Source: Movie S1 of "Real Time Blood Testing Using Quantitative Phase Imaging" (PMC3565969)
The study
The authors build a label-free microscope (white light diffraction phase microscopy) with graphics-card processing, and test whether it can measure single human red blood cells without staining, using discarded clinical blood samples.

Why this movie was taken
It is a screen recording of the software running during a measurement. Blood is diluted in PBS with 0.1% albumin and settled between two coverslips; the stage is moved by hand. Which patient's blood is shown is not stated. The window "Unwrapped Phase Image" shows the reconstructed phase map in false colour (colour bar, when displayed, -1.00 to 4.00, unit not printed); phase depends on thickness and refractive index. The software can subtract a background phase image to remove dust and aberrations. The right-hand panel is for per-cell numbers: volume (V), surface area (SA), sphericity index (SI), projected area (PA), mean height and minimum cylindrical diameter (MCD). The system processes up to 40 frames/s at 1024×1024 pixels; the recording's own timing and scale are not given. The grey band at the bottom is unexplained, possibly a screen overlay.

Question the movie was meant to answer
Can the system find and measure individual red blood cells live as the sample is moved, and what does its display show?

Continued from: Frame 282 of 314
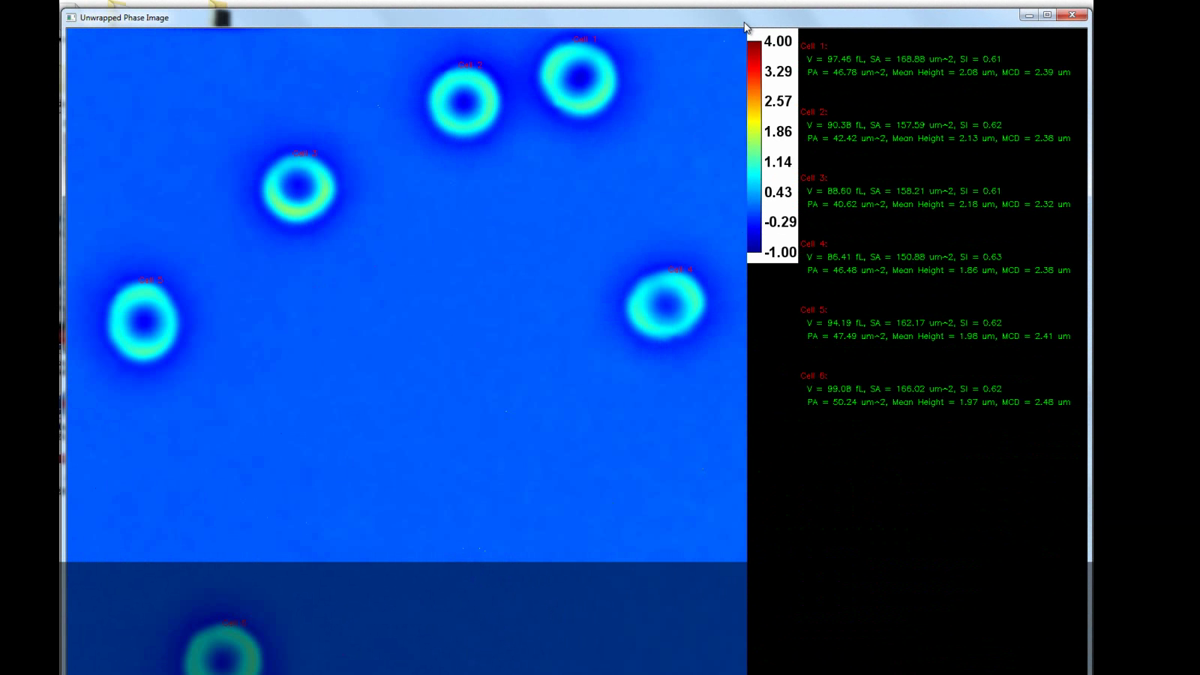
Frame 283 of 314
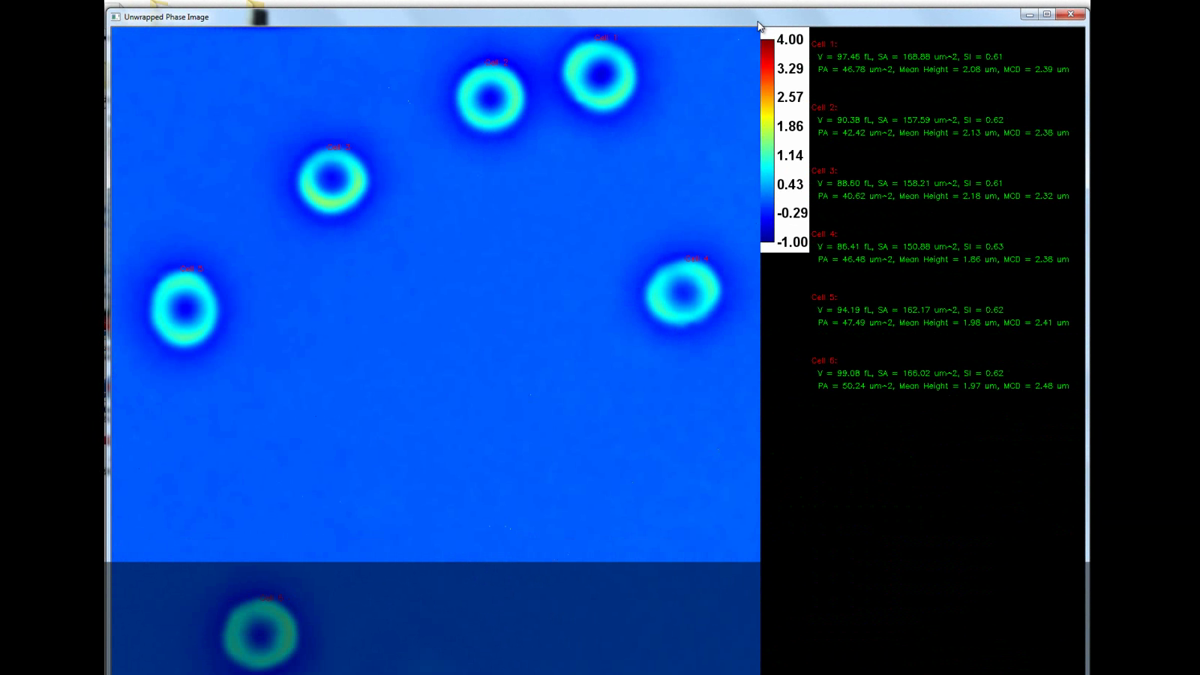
The red cells show no sign of change: all six lists are identical to the last digit, so the panel was probably not refreshed, and the discs look smaller only because the recording is zooming out. Cell 6 is now seen whole, a closed, thick rim around a thin centre, so its listed values come with an ordinary biconcave form.

With all six cells in view, the same list shows how size and slack membrane combine. By calculation, cells 4 and 6 both carry about 60% more area than equal-volume spheres, yet their MCDs are 2.38 and 2.48 µm, because cell 4 has less volume to thread through. Cell 1 holds 13% more volume than cell 4 but nearly matches its MCD, at 2.39 µm, with about 65% excess area. Slack therefore seems to offset size, within the measurement's scatter, so a larger MCD alone should not be read as less slack membrane.

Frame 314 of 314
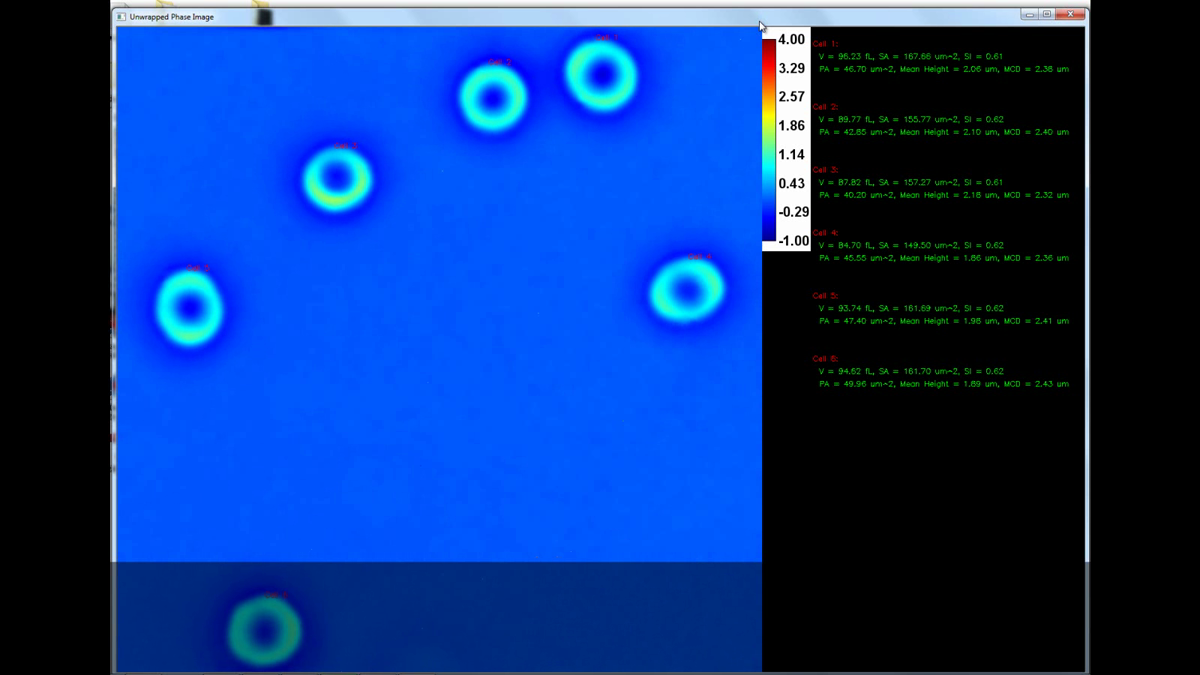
The red cells probably hold their water and membrane to the end of the recording: six settled, biconcave discs that keep their rims, dimples and near-constant places on the glass. Compared with before the zoom, cell 4's oval has turned by about 6° and shifted by a few tenths of a micrometre, while cell 5 has held still, so the discs rest on the glass without all being firmly bonded to it.

Their listed volumes dip by several percent, waver and only partly recover. Cells 1 to 5 end 0.5 to 2.0% lower and cell 6 4.5% lower. Cell 6's decline is gradual: it slips from about 10% to 5% above the mean of the others. Its listed area falls 2.6% too, and its mean height drops from 1.97 to 1.89 µm over an almost unchanged outline, so a slow local phase drift is likelier than water loss.

Cell 6 now lists less volume than cell 1 (94.62 against 96.23 fL), so neither can be ranked largest. Its MCD is still larger, 2.43 against 2.38 µm, and by calculation its excess area is about 61%, against 65%. Less slack membrane in cell 6 therefore remains the better-supported difference.

The system does find and measure single cells live, but one reading resolves volume only to within a few percent, and shared focus or phase bias can shift it further.

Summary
Settled human red cells delay light mainly through their haemoglobin, so their phase maps show biconcave discs. Membrane area beyond what the volume needs lets such discs fold through narrow passages. Two discs were visible at frame 1 over an uncorrected slope, and the stage carried them away by frame 28. At frame 29, background subtraction flattened the empty field. The first cell was listed at frame 55, three by frame 62 and six by frame 92, and all stayed passive discs as the stage moved them. Refocusing, captioned from about frame 157 to 198, changed every cell together. Cell 1 went from 84.29 fL (frame 149) down to about 70, up to almost 103, and then to 92.81 (frame 189) and 96.23 (frame 314); its listed area ended about 8% higher after swinging from 133 to 172 µm². That exceeds the few percent of stretch red cell membrane tolerates, so focus and halo are likelier causes than swelling. From about frame 209 to 283, the recording zoomed into the panel and back while values scattered by a few percent. Cells 3 and 4 turned slightly on the glass in that time. I saw no convincing change in any cell's shape or water content.

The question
Partly answered. The software found, labelled and listed individual cells live as the stage moved (frames 55 to 149). The display shows the phase map beside volume, surface area, sphericity, projected area, mean height and MCD for each cell. Frames 28 to 29 show why background subtraction matters. Labels are not identities, however: numbers 4 and 5 swapped between two cells several times at frames 79 to 95, so a number cannot be followed as one cell while the sample moves.

Accuracy is not shown. Cells cut by the field's edge read falsely small, volumes sagged during stage movement around frames 79 to 95, refocusing shifted volumes by over 10% (frames 149 to 189), and dimples read below saline, a known halo error in this kind of microscopy (PMC13340711). There is no independent volume measurement, and phase alone cannot separate thickness from haemoglobin concentration. Only sparse, well-separated discs were tested, so crowded or abnormal cells remain untested, and the processing speed cannot be checked.

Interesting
1. Cell 6 carries less slack membrane than cell 1. By calculation its area exceeds an equal-volume sphere's by about 60 to 64%, against 65 to 68%, at settled focus, and its MCD is larger before and after refocusing (frames 149, 314). It may be less able to enter narrow passages. Confidence is moderate: the gap narrows to about 2 points while focus changes (frames 172 to 204), so phase bias could contribute. Micropipette aspiration or graded channels on the same cells would test it.

2. Cell 3 stays narrower and taller than cell 4 (40.20 against 45.55 µm², 2.18 against 1.86 µm at frame 314), even when defocused, and its rim is thicker on one side. That side turned by roughly 20° between frames 208 and 285, so it probably belongs to the cell and not to the optics. Its cause is a guess, perhaps older, haemoglobin-dense cytoplasm, uneven shape or tilt. Absorption imaging of haemoglobin, two-medium phase measurement and confocal sections could separate these.

3. Cells 4 and 5 stay oval, with long axes 65 to 75° apart (frames 149, 314). Shared flow or image distortion is therefore unlikely. Cell 4 turned by about 6° and shifted slightly between frames 208 and 285 while keeping its oval, which weakens firm local adhesion as the cause and favours a lasting trait of the membrane skeleton; the outlines are secure, the cause is not. Lifting and resettling the same cells, or changing the coating, would tell.

